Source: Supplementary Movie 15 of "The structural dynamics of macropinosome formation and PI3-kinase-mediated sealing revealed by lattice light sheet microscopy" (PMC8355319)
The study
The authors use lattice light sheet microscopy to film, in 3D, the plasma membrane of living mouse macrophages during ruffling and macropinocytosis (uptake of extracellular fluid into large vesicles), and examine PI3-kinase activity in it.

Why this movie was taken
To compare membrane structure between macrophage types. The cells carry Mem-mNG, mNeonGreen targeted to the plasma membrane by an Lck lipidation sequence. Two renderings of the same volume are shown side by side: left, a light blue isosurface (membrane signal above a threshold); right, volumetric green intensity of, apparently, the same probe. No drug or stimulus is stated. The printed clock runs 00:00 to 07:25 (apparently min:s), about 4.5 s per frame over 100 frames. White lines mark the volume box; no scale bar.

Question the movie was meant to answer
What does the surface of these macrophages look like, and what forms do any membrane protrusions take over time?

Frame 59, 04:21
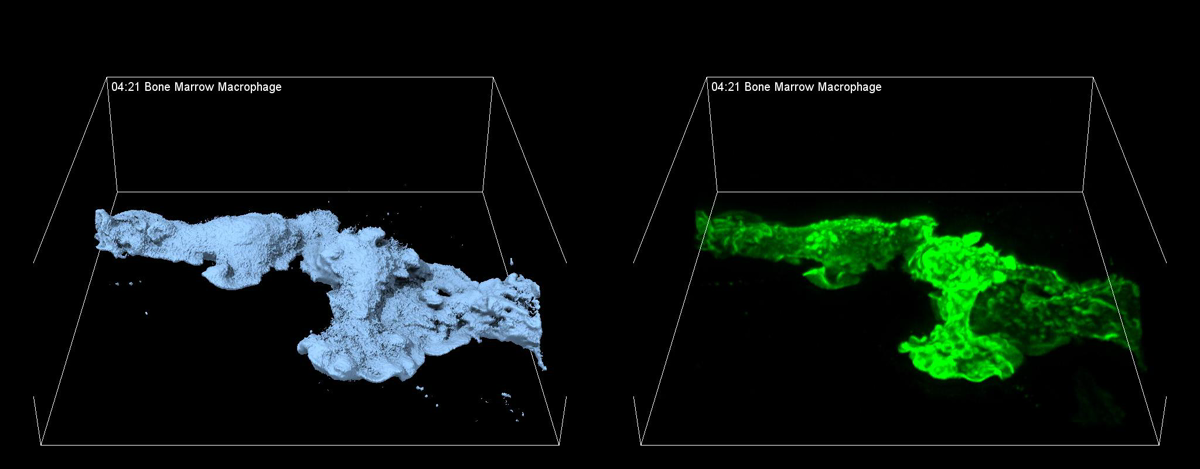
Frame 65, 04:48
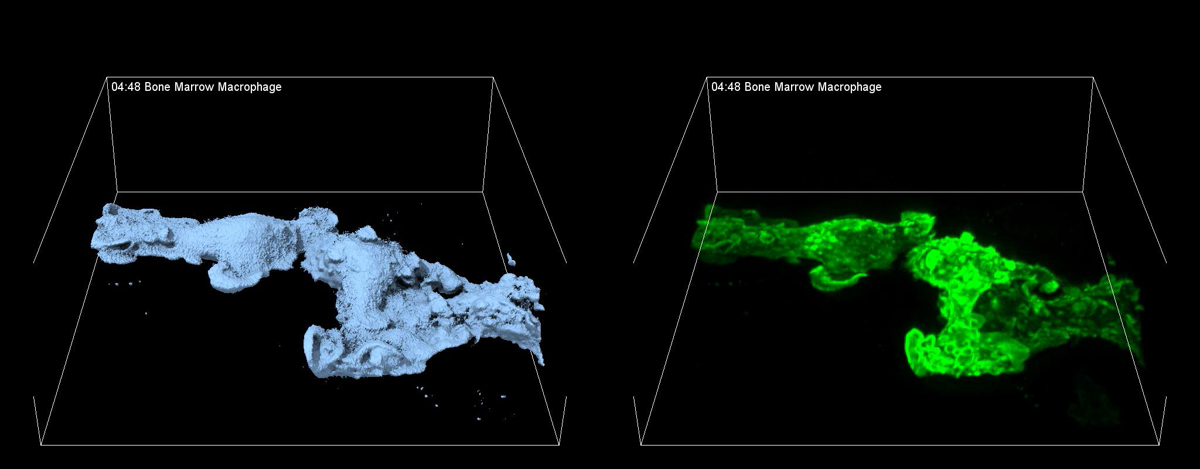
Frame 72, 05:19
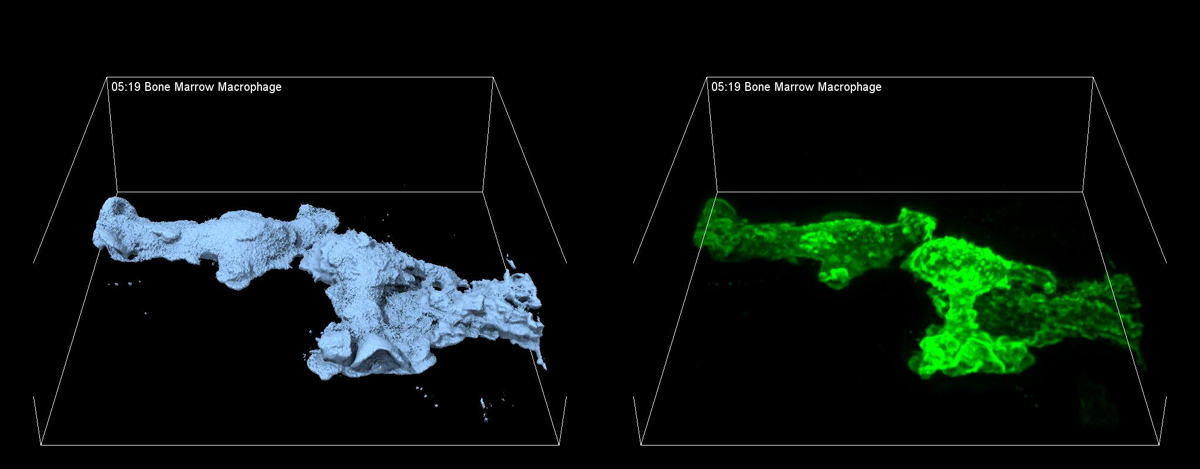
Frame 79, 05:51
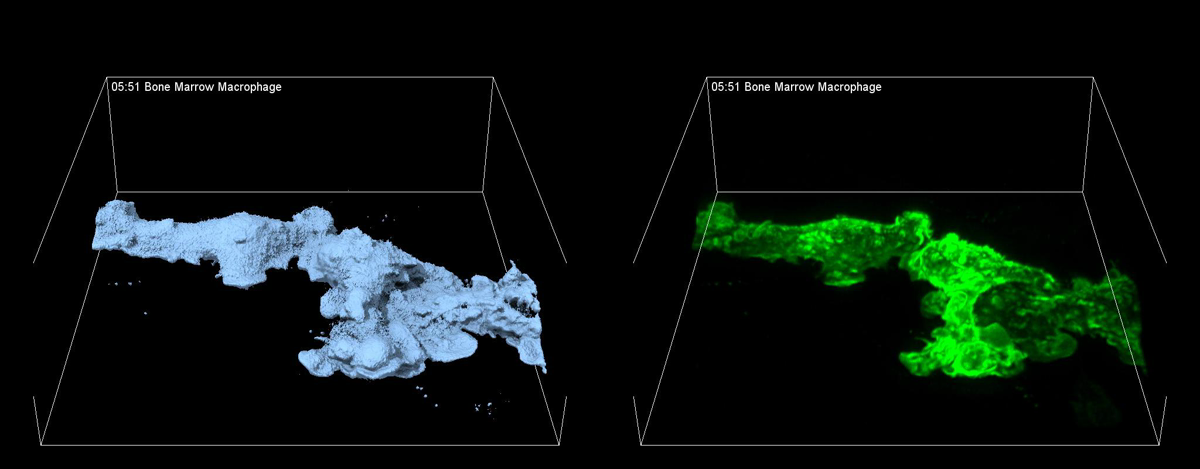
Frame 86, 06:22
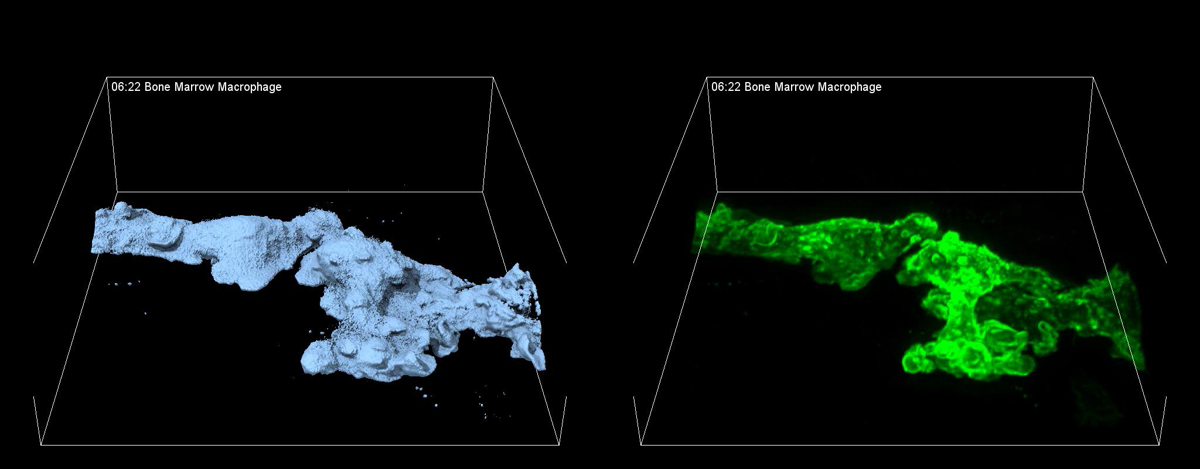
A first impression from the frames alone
A single-peaked tent sheet lowers onto its base and leaves a dome, with no spike visible at the peak. Seen: an arched fold (frames 65-66) rises to one sharp peak (frames 68-72), leans down (frame 74), and becomes a smooth dome above layered lips (frames 77-80) with a closed Mem-mNG ring. Known: in other macrophages, actin-rich ribs or spikes have been reported to support ruffles that cross or fold to enclose fluid. Inference: here one peak without a projecting spike seems to act like a canopy that drops shut. Either a rib is embedded in the sheet, or the sheet is held by curved branched actin alone.

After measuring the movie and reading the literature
Arched membrane flap folds down into a dome
In one event in one macrophage, an arched flap of membrane with no spike visible at its peak lowers over about a minute into a smooth dome; whether it sealed or held hidden actin is untested, and the source paper already describes and pictures this kind of fold-back.

The tests that would settle the mechanism cannot be run here: this movie has one membrane probe and no actin, no dextran and no slices. So the rib, the forces and the seal are untested. What can be checked is one event in one cell.

That event is real. A low fold appears on the macrophage's foot at frames 64-65, opens into an arch, stands tallest at 70-73, tips forward, and has covered its mouth by about frame 76. Surface and intensity renderings agree, and drift and repeated frames do not explain it. The peak is a blunt crest: the arch spans roughly 7 micrometres, its apex angle falls from 129 to 108 degrees, and its tip radius is near one micrometre. The ring is almost complete at frames 79-80 but not at 77-78, and is seen only in projection.

No spike projects at the apex. Thin spikes are commoner in the RAW 264.7 movie, a median of 26 per frame against 3 here, though RAW is shown larger and the counter cannot see the apex. Two findings go the other way. This cell is not free of spikes, and one stands beside the neighbouring cup. The sheet is also slightly brighter under the apex in 3 of 7 frames, with similar bumps elsewhere. A hidden actin bundle therefore remains possible.

The simplest account is a lamellar ruffle that curls back onto lower lips of the same foot. Among four other movies, one repeats the full sequence (Movie 5), with closure shown in planes in Fig. 3. Movie 8 has peaked sheets that lean over, with small pointed tips early on. Inhibitor-treated Movie 6 includes some spikes. RAW ruffles carry rods. Sealing in our event is inferred: the paper shows a ruffle that looked closed but was open, and our dome flattens within about a minute.

This is not new. The authors report no tentpole-like structures in bone marrow macrophages, with lamellar sheets instead, and describe 'tidal wave' ruffles. Supplementary Fig. 3b is by eye a still of this very arch. Rac1-driven ruffles without tent-poles were reported to fold and close, and a review accepts fold-back flaps.

What is left is small: a ruffle with no projecting spike may gather its curvature at one crest as it folds. One event from one angle cannot establish that.

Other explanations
1. An actin rib embedded in the sheet (about 15%). For: the crest narrows from 129 to 108 degrees and is slightly brighter at the apex in 3 of 7 frames. Against: similar bumps elsewhere in the same frames; no projecting line, while RAW ribs show with the same probe. A bundle that does not deform the membrane would be missed.
2. The dome only looks closed, then collapses (about 35%). For: the ring is incomplete at frames 77-78, the dome flattens by about 87-90, and the paper's inhibitor-treated ruffle looked closed in surface view but was open in planes (Fig. 3f). Against: almost full ring with darker lumen at 79-80.
3. A pressure bleb (under 5%). Against: free rim and open mouth for about ten frames.
4. Rendering or threshold artefact (under 2%). Against: both renderings agree; debris and frame checks are clean.
5. Perspective on a round arch adds to the peak (about 40% as a contribution, not exclusive of the others). One viewing angle cannot settle it.

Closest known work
Nearest, opened: PMC8355319 (source): same movie, same fold-back form and same no-tentpole conclusion. Left as new: only the time course and apex shape of one event.
PMC8042924 (opened at matching passages): ruffles made by light-activated Rac1, devoid of tent-pole arrangements and even in height, that fold, collapse and close after deactivation. Differs: not macrophages, optogenetic drive, no single peak.
PMC7616836 (review, opened at matching passages): mammalian macropinosomes can come from flaps that fold back on themselves, citing the source paper.
PMC6219714 (Condon 2018, tentpole ruffling in RAW cells): not in the open collection; known only through the source paper.
PMC11507850 (search result only): abstract says circular dorsal ruffles have veils without supporting columns.

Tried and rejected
A first upscaling script failed. A first automatic rim trace jumped to the lower lip in frames 70-73 and was replaced by one with a fixed apex waypoint. A ring tracker jumped to smaller rings from frame 81, so no shrinkage rate is claimed. The internal rib search was inconclusive: a 4-8 level apex excess in 3 of 7 frames, against a bright overlapping background; the earlier wording that no apex peak was seen is withdrawn. The spike ratio between movies is not size-matched. Further searches gave nothing closer.

